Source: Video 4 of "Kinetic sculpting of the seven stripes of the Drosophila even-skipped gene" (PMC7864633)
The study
The authors film transcription of eve, a developmental patterning gene, in living Drosophila melanogaster embryos, and measure how its activity varies between nuclei, over time and along the anterior-posterior axis.

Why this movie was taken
It is one of 11 recordings used for the measurements. The embryo carries one paternal copy of a BAC with the eve regulatory region, its coding sequence replaced by MS2 stem loops and the yellow gene. Red is histone-RFP, marking nuclei. Green is MCP-GFP, which binds MS2 loops in RNA; a green spot in a nucleus reports nascent transcripts at the transgene. Single panel: maximum projection of 21 confocal planes 0.5 µm apart, 63x objective, one stack every 16.8 s, covering a section along the anterior-posterior axis. Printed clock: minutes of nuclear cycle 14 (nc14), 0.00 to 50.46. Scale bar 10 µm. Some frames are repeated in the file.

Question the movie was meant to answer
When and where is the eve reporter transcribed during nc14, and how does activity in individual nuclei change over time?

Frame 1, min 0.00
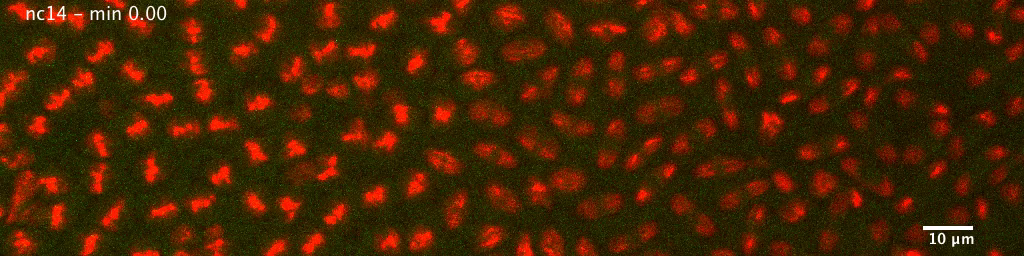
This is a syncytial *Drosophila* blastoderm, where nuclei share one cytoplasm and divide just beneath the surface. After the thirteenth division comes the long interphase of nc14, when, as known from other work, membranes grow in between nuclei and zygotic transcription rises sharply. Maternal factors and gap proteins act through separate eve enhancers, and the transcribing nuclei resolve into seven stripes. Here each nucleus should carry one paternal eve reporter. Its nascent RNA forms MS2 loops that gather MCP-GFP into a spot, whose brightness follows the polymerases currently on the gene. The experiment asks which nuclei transcribe, when and how steadily.

At the start of the clock the nuclei are still finishing mitosis 13, out of step along the axis. At one end, histone-RFP marks compact, widely spaced bars of condensed chromatin, probably metaphase to early anaphase. At the other end, smaller, dimmer, more crowded bodies, many paired, look like newly separated daughters, probably in late anaphase or telophase; elongated figures between them are probably intermediate stages. This gradient fits a mitotic wave that has already passed the crowded end. MCP-GFP is diffuse, with no convincing transcription spots, as expected because condensed chromosomes are largely silent and mitosis aborts nascent transcripts.

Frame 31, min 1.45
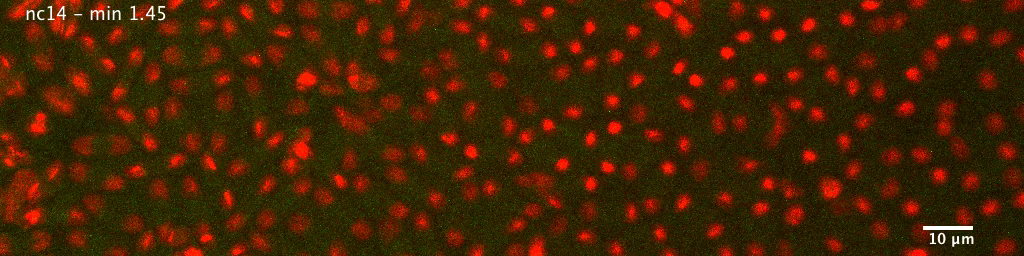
The mitotic wave now completes its sweep, and the last metaphase nuclei split into daughters. At the late end, histone-RFP plates hold until about 0.3 min, broaden by 0.6, resolve into sister pairs by 0.9 and then move apart, roughly doubling local nuclear density. Anaphase onset travels away from the crowded end, crossing about 80 µm in just over a minute, roughly 1 µm/s. That is too orderly for independent timers. Work on other embryos attributes such waves to Cdk1 activity coupled by diffusion through the shared cytoplasm, with APC/C then triggering sister separation, or else to mechanical signalling between nuclei [PMC3813724]; neither is visible here.

Early-dividing daughters become rounder, more compact and brighter, as expected when sister chromatin passes from late anaphase into telophase. MCP-GFP still shows no convincing transcription spots. The reporter is probably still silenced by compact chromatin, and nuclei at the two ends will probably begin nc14 transcription from slightly staggered starts.

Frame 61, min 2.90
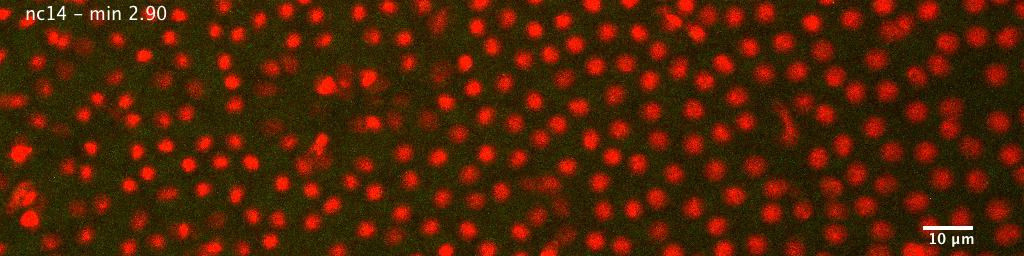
The daughters are leaving mitosis and rebuilding interphase nuclei, in the same order in which they divided. At the early-dividing end, histone-RFP spreads from compact bodies into larger, rounder, more even disks about 4 µm across. At the late end, elongated, newly separated chromatin masses shorten into small bright bodies, probably telophase nuclei, about a minute behind. Envelope reassembly, nuclear import and chromatin decondensation probably drive the swelling. Spacing also becomes more regular, which in other work depends on astral microtubules and actin keeping neighbouring nuclei apart.

Not every nucleus follows this course. Toward the late end, a few bright clumps persist, some stretched or touching, while a dim nucleus nearby fades almost completely. Some may be failed separations, and the fading one may be sinking out of the imaged layer, as damaged nuclei do in nuclear fallout; overlap in projection could also produce clumps.

MCP-GFP still forms no convincing spots, so even the most expanded nuclei show no detectable reporter transcription yet.

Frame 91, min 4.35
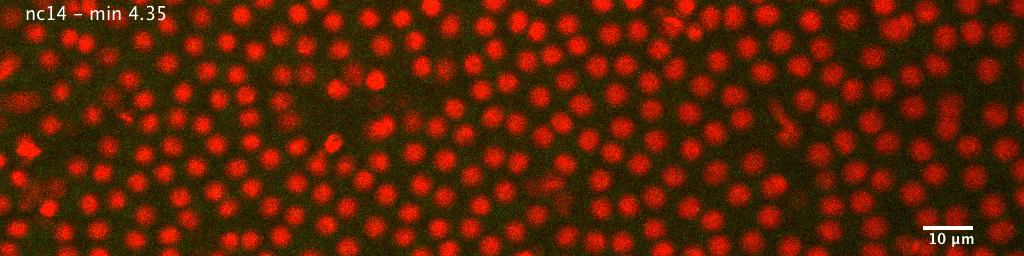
The late-dividing nuclei now catch up in re-forming interphase, so the mitotic stagger is fading before any detectable reporter transcription. Their histone-RFP spreads from compact bodies about 2.5 µm across into rounder, softer disks of 3.5–4 µm; early-dividing nuclei enlarge only slightly. Nuclear import and chromatin decondensation probably drive this swelling, making DNA more accessible to Pol II.

Nuclei at the late end also glide about 2–3 µm toward the middle of the field, where neighbours barely move, so this is not simple drift. Similar post-mitotic return movements in other embryos involve cytoskeletal relaxation.

Several dim nuclei brighten as they round up, so they are probably rising into the imaged layer: dimness alone should not be read as fallout. The bright clumps left by the late divisions take different courses. Two round up toward near-normal disks, one stays compact, and one touching pair starts to swell as a single large oval, as expected if its sisters failed to separate. A streak near the early-dividing end does not expand.

MCP-GFP forms no convincing spots, so decondensation alone has not yet produced visible reporter activity.

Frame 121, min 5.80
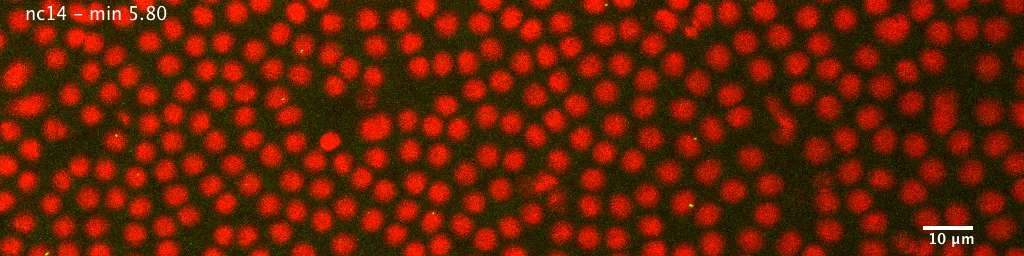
Transcription of the reporter becomes detectable, starting sporadically rather than all at once. MCP-GFP first gathers into a faint spot in one nucleus of the early-dividing half at about 4.6 min, then brightens as more nascent RNAs probably accumulate on the gene. A second nucleus, in the late-dividing half, lights up by 4.9, and by 5.8 about ten of the couple of hundred nuclei carry a spot, most with dark neighbours. Each has one, as a single paternal copy predicts. Initiation must slightly precede each spot, since polymerases must first make the loops.

Spots appear in both halves, so mitotic order alone does not set onset. Chance promoter activation probably contributes; this scatter is not yet a stripe pattern.

Late-dividing nuclei have now swollen to about 4–4.5 µm. Two of the irregular bright clumps have become near-normal nuclei, so a clumped start does not doom a nucleus. Another stays small and unusually bright, and the touching pair is now one oversized oval nucleus, probably a failed separation; large elongated masses and a small fragment elsewhere remain suspect.

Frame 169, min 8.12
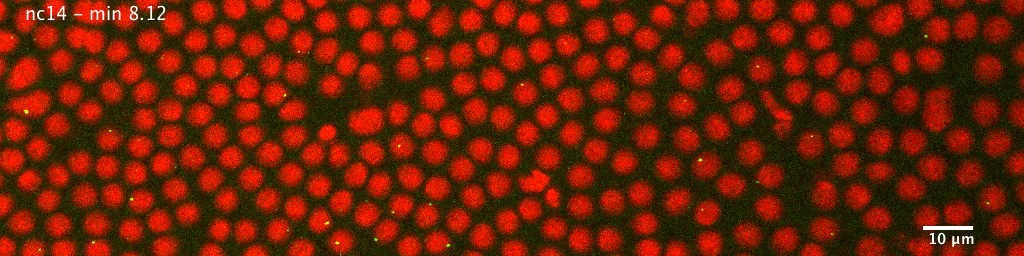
Reporter transcription is spreading by recruiting more nuclei: spots rise from about ten to roughly 35–40, scattered along the whole section, still a small minority and with no stripe. The late-dividing half is ahead, with nearly 30 spots against about 10 in the early-dividing half, so nuclei that left mitosis first are not the first to fire. One nucleus shows the course of a switch-on. It gains a faint MCP-GFP spot at about 6.1 min, brightens until about 7, then holds with little change. Polymerases were probably loading repeatedly until new initiations were roughly balanced by transcripts released at the gene's end. Several earlier spots persist, so activation is often sustained for minutes rather than a single initiation. Nuclei reach it at different times, probably because each promoter's first activation is partly a chance event.

Nuclei also keep swelling, to about 5 µm. Near the switching nucleus, a dim one fades to almost nothing, strengthening the case for fallout there, and a compact bright body starts to shrink. An oversized neighbour stays single and rounded, probably after a failed separation. Another oversized nucleus carries a spot, so abnormal division need not prevent transcription.

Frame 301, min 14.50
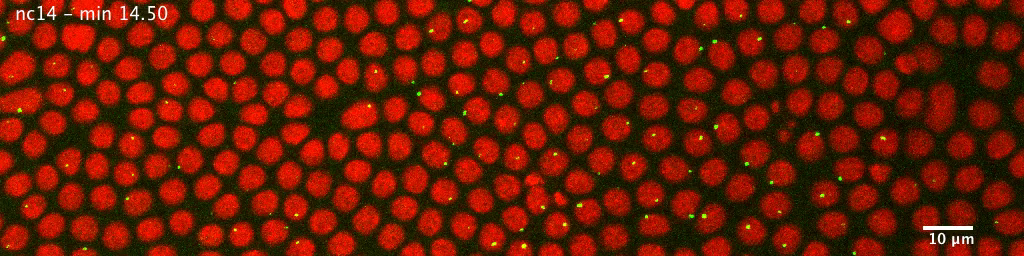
Reporter transcription becomes widespread but intermittent: nuclei carrying a spot rise from about 35–40 to roughly 100, close to half of those in view, while some nuclei switch off. Near the late-dividing end, one nucleus gains a faint MCP-GFP spot at 9.0 min, peaks near 10.2, is faint again by 12.2 and is dark by 13.3. Two neighbours lose spots between 12.2 and 13.3, just as another switches on. This fits bursts lasting minutes: initiation probably stops, then remaining polymerases run off.

An oversized nucleus there shows two spots, up to about 3.5 µm apart, that brighten and dim out of step. It probably holds two reporter copies after failed sister separation, so each copy appears to burst independently in a shared nucleus.

The balance along the axis also reverses. The early-dividing half overtakes the other by about 11.6 min, and spots become densest from around mid-field well into that half, while a strip in the late-dividing half, about 30–40 µm short of mid-field, stays almost empty. Such a local contrast is hard to explain by mitotic timing; positional inputs, probably gap proteins, may be biasing activity, but no stripes are resolved. The irregular chromatin masses shrink and break up, probably sinking as fallout.

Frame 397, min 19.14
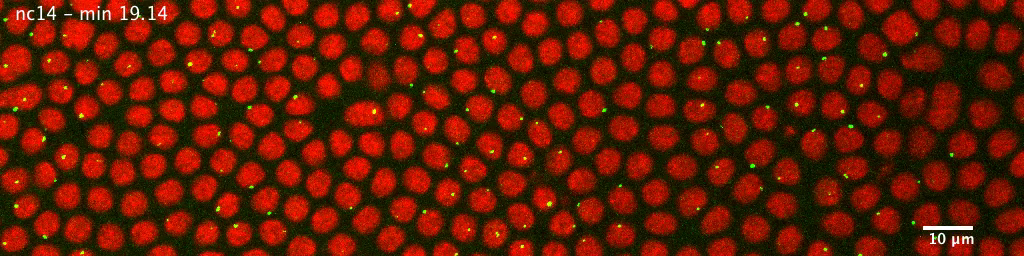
Bursting now redistributes reporter activity as it reaches its widest extent, rising from about 100 spots to a peak near 130. Nuclei in the late-dividing half catch up, going from about 45 spots to 75, while a patch just past mid-field toward the early-dividing end quiets, from about 18 spots to 8 within 20 µm, as more nuclei switch off than on. One nucleus in that patch completes a burst: its MCP-GFP spot is faint at 14.5, bright by 16.0, weak by 18.3 and gone by 19.1. A neighbour's faint spot disappears by 15.1, returns at 16.8 and strengthens, so silence can be a pause rather than lasting repression. Initiation probably stops before each spot fades, because polymerases already on the gene still carry loops.

Neighbours sharing similar positional inputs therefore still behave independently. The thinning could be early gap-repressor refinement between stripes, but chance bursting could explain it too; activity is uneven along the axis, yet no stripe borders are clear.

Beside an oversized nucleus in the late-dividing half, one nucleus that had fired a spot at 14.5 loses it and then steadily dims in histone-RFP from about 16.5, probably sinking. The mid-field chromatin fragments fade away, as expected if fallout is clearing them from the surface layer.

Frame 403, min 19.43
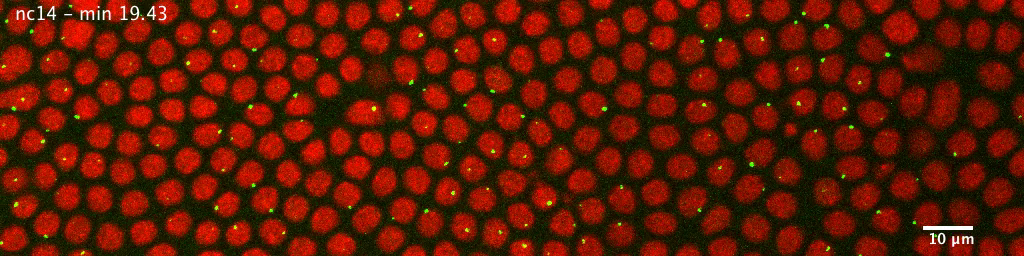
Reporter activity is essentially steady over this single 17 s step. In the group of nuclei around an oversized one, about 8 µm long, each clear MCP-GFP spot persists with only small changes in brightness, and none clearly starts or ends a burst. That is expected: in other work, polymerases take a couple of minutes to cross this reporter, so loops already on the gene should keep a spot visible even if initiation has just stopped. The oversized nucleus shows one bright spot. If it holds a second reporter copy, that copy is silent or undetected.

The dim nucleus beside it, which carries no spot, abruptly loses about 40% of its histone-RFP. It had been fading gradually for three minutes, so it was probably already sinking, but this sudden loss is not biological speed: the whole field drops by several per cent in both markers in the same step, and only the faintest nuclei lose much more, as expected if the imaged stack moved slightly away from deep nuclei.

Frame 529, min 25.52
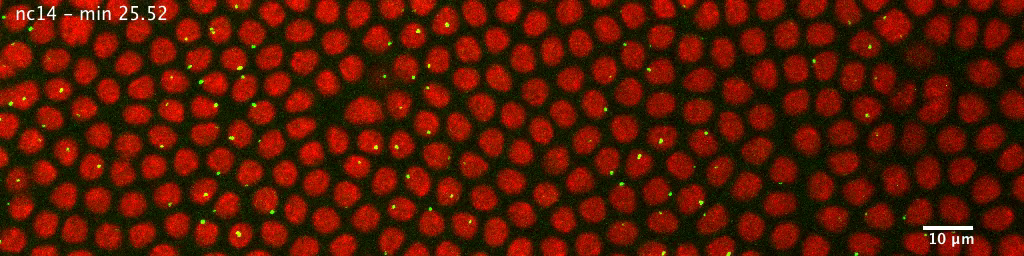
Reporter transcription is now becoming spatially patterned: nuclei between emerging stripes fall silent while those within them keep bursting. MCP-GFP spots gather into about four or five loose bands roughly 40 µm apart, close to the known eve stripe spacing. Around mid-field, about ten scattered spots thin to almost none; another gap opens halfway toward the early-dividing end. The total falls only modestly, so this is mainly redistribution. Gap repressors probably shut off the stripe enhancers in interstripe nuclei, and polymerases already on the gene then run off. Many nuclei within the bands remain dark, so position probably changes the odds of bursting rather than fixing activity.

At the early-dividing end, one strong spot weakens by 21.5 min and is gone by 22.3. An elongated, oversized nucleus nearby develops a notch and becomes bent and two-lobed, perhaps revealing incompletely separated sisters. A dim nucleus beside it keeps losing histone-RFP while several neighbours stay bright, which favours local sinking over a focus shift.

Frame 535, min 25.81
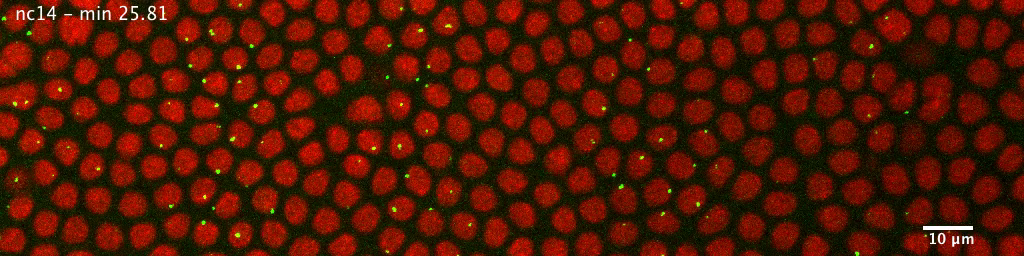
The emerging bands hold over this 17 s step: bursting nuclei stay grouped and the gaps between them stay quiet, so patterning is slower than the flicker of single genes. The clearest local change is at the early-dividing end, where a bright MCP-GFP spot appears at the lower margin of a nucleus beside the two-lobed one. A faint spot on that nucleus's opposite side is lost; at nearly 5 µm away, it is unlikely to be the same locus moving. Going from undetected to bright in one step is also fast for a promoter loading polymerases one by one, so an already active gene may have come into the imaged depth. The spot could instead belong to the dim nucleus below.

The two-lobed nucleus's small spot nearly vanishes, too briefly to call a burst's end. Two dim nuclei lose more histone-RFP, but the whole field drops by 5–9% in both markers in this same step, which points to a small change in imaged depth; the extra dimming and these sudden spot changes are therefore weak evidence for either fallout or switching.

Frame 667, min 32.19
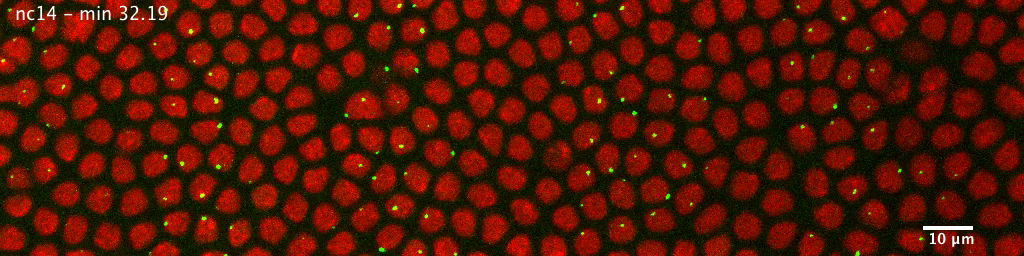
The stripes become cleaner and also move: nuclei on one flank of each band switch off while nuclei on the other flank switch on, so the pattern travels across cells that stay put. The three bands from the late-dividing half to just past mid-field slide about 5 µm toward the late-dividing end in under 7 min, whereas the nuclei there shift less than half a micrometre along the axis. On the second band from that end, MCP-GFP spots clear from the mid-field side, leaving a largely silent gap nearly 20 µm wide. One nucleus in that gap completes a final-looking burst: bright by 26.7 min, weaker by 29.9, gone by 31.0. Repressors probably stop initiation at such borders, and loaded polymerases then run off; in other work gap domains drift anteriorly during nc14 and the pair-rule stripes follow [PMC5633203]. The early-dividing end instead recruits nuclei, from about 14 spots to more than 20, so stripes mature at different times.

Beside the gap, the oversized nucleus gains a spot by 27.8 min that brightens by 29.0. A fainter spot about 5–6 µm away, at its margin, strengthens only by 31.0. This supports two reporter copies sharing one nucleus but firing independently, unless the marginal spot belongs elsewhere.

A nearby, barely visible nucleus appears to keep a bright spot throughout, so a deep or dim nucleus can still transcribe; weak histone-RFP alone does not establish terminal fallout.

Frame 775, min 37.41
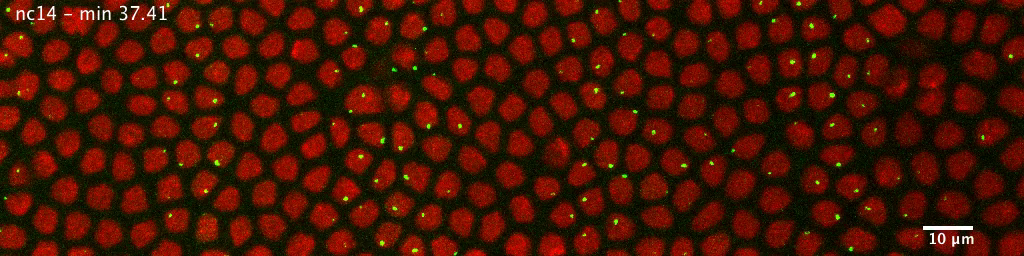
The stripe pattern near the late-dividing end continues to refine as interstripe nuclei shut down while those at the very end stay active. This clears a quiet gap between a band at that margin and its neighbour. One gap nucleus has a bright MCP-GFP spot at 32.2 min that weakens through 33.9, barely shows at 34.8 and is gone by 35.7; the nucleus beside it darkens by 34.8, and neither restarts. Gap repressors probably stop initiation, leaving loaded polymerases to run off.

Silencing is not yet uniform. A nearby nucleus loses its spot by 33.9, regains it at 35.7, brightens at 36.5, then appears dark at 37.4. That last loss is faster than expected from run-off, so a shift out of the imaged depth is possible. Toward the margin, another nucleus's faint spot strengthens by 35.7 and persists.

The opposite end is still building. The early-dividing band grows from about 22 spots to 31, spreading toward mid-field so that it partly fills the gap before the next band, and its spots become about a quarter brighter while the other main bands stay similar, probably reflecting more polymerases per active gene. Two or three nuclei at the extreme early-dividing margin also become active from about 33 min.

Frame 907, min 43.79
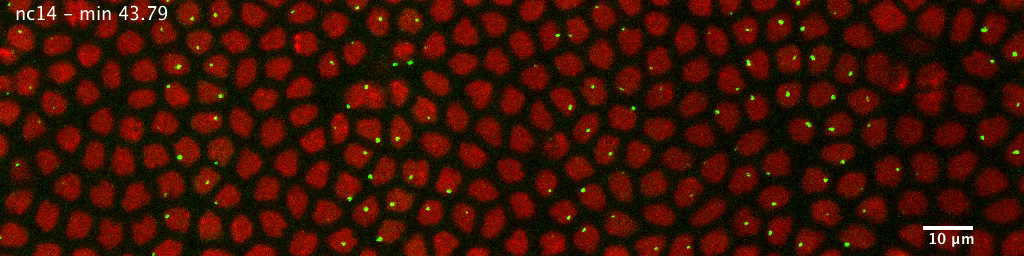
Most stripes have settled into maintenance: their domains largely hold while individual reporters within them keep bursting out of step, so a steady band is built from unsteady genes. Bands of MCP-GFP spots stay about 40–50 µm apart, with mostly silent nuclei between them in the late-dividing half and at mid-field. The two bands nearest the early-dividing end are not yet separated; nuclei between them still fire at nearly half the density of the bands, so posterior-style refinement there lags. The early-dividing margin still recruits, rising from about two spots to six, probably part of another stripe entering there.

Around the oversized nucleus, one neighbour's spot nearly disappears by 39.4 min, returns by 40.6 and is bright by 42.6, while another stays bright until 41.5 and then weakens. A nucleus on the gap side fires only faintly from about 38 to 41.5 and then goes dark, suggesting that repression there allows occasional weak initiation.

The oversized nucleus keeps both spots throughout, strengthening the case for two reporter copies. The barely visible nucleus nearby loses its spot around 40.6, regains it faintly, and is bright at 43.8; bursting or depth shifts could explain this.

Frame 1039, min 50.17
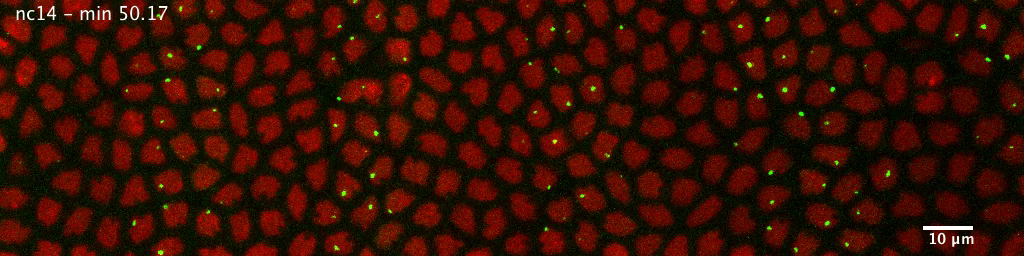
Reporter activity is now declining unevenly, with some domains shutting down while stripe cores keep bursting. Nuclei carrying an MCP-GFP spot fall from roughly 120 to 95. The stripe at the late-dividing margin goes almost silent, and its nuclei do so individually: one stays bright until about 45.8 min, fades by 47 and is dark by 47.9. Two neighbours dim, fire again from 47, then stop by about 49 and 50.2. Fewer restarts probably cause this decline, though deeper loci could also be missed. Toward the early-dividing end, the last filled gap clears: about 13 spots there fall to three, finally separating the two bands.

The stripe containing the oversized nucleus loses spots on its mid-field flank, while neighbouring stripes gain a few on the flank facing the late-dividing end. This may reflect the anterior shift known for eve stripes [PMC5633203], if that end is anterior. Diffuse nuclear MCP-GFP has also risen in bands, and in several stripes this haze sits about 8–10 µm behind the active spots. Nuclei there have probably kept tagged RNA from earlier transcription, so the haze records where each stripe has been.

Nuclei become angular and notched, possibly the lobulation described during cellularization. The barely visible nucleus loses its spot by about 46 min.

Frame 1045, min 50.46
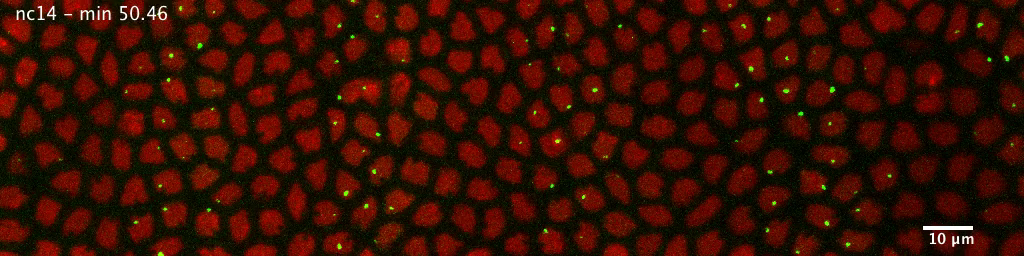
The stripe pattern holds over this last 17 s step: active nuclei stay grouped in bands, the gaps remain mostly silent, and nuclei keep their positions and angular outlines. At the late-dividing margin the silenced nuclei stay dark, with no restarts. Two neighbours there keep faint MCP-GFP spots, so shutdown is nearly but not fully complete. The next nucleus toward mid-field keeps its stronger spot, which looks dimmer and slightly split. That could reflect fewer polymerases on the gene or resolved sister copies after replication, but one step is within normal flicker.

Because the recording ends here, it cannot show whether the declining domains are permanently off or merely paused. Across nc14, the reporter went from silence after mitosis to scattered onset near 5 min, then to bands by about 25 min and late, uneven decline. Position probably sets the chance of bursting, while each promoter fires on its own schedule.

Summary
This syncytial blastoderm turns positional information into stripes through genes that fire intermittently. At 0 min a mitotic wave is crossing the field, and its last nuclei separate by about 1.5 min. Daughters then swell and round up, with no detectable reporter transcription until about 4.6 min, when single MCP-GFP spots appear in scattered nuclei. Spot-bearing nuclei rise to about 35–40 by 8 min, 100 by 14.5 and a peak near 130 by 18–19. Individual spots brighten, fade and sometimes return over minutes, probably as initiation starts and stops and loaded polymerases run off.

Activity is still broad at 19 min, gathers into loose bands by about 25 as the total falls to about 100, and is cleaner at 32 as nuclei between bands fall silent. Gap repressors, not imaged here, probably drive that silencing. The bands also travel toward the late-dividing end across nuclei that stay in place. From about 37 to 44 min most bands nearly hold while their nuclei flicker out of step, but the gap nearest the early-dividing end clears only afterwards. By 50 min activity has declined unevenly, almost disappearing at the late-dividing margin, and nuclei have become angular and notched.

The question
The movie answers this clearly in outline and partly in detail. Frames at 0.00 and 5.80 min bracket the onset; 19.43 shows widespread, uneven activity without clear stripes; 32.19 and 50.46 show bands about 40 µm apart, nearer 50 toward the early-dividing end, with mostly silent gaps. The intervening frames show individual nuclei switching on, fading, restarting or staying dark, so a stripe is a region where bursting is likely, not one of constant activity.

The axis is unlabelled here, but the companion animation of this dataset matches the positions of active nuclei, and its stripe colours, compared with other companions, suggest stripes 3–6 in full view, with parts of 2 and 7 at the margins. The late-dividing end is then anterior. The movie cannot separate initiation from elongation by eye. Small jumps in imaged depth, as at 19.4 and 25.8 min, can mimic dimming or switching, and the end of the recording leaves permanent silence unproven.

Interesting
1. Bands move across nuclei. Between about 25 and 50 min, the gaps shift roughly 10–20 µm toward the late-dividing end, while most nuclei move no more than 1–2 µm along the axis. Late on, diffuse nuclear MCP-GFP trails several bands by about 8–10 µm, probably RNA left by earlier transcription. Nuclei are therefore changing state, as in the anterior eve shift attributed to moving gap domains [PMC5633203]. Confident of movement, less of cause. Test: track nuclei with a marked axis and altered gap-gene dosage.

2. Two separate oversized nuclei each carry two separated spots. At the late-dividing end, one pair brightens out of step from about 9 to 14 min; another nucleus, which swelled from a touching pair after mitosis, keeps two from about 28 to 44. Failed sister separation may have left two reporter copies bursting independently in one nucleus. Moderately sure; a neighbour's spot could overlap. Test: DNA FISH for copy number, plus 3D tracking of induced failures.

3. Mitotic order does not predict first transcription. At 8 min the late-dividing half leads, with nearly 30 spots against about 10, and by about 12 min the other half overtakes it. Promoter activation or positional input may limit onset more than mitotic exit. Tentative, from one embryo. Test: regress each nucleus's onset on its anaphase time and position across embryos.

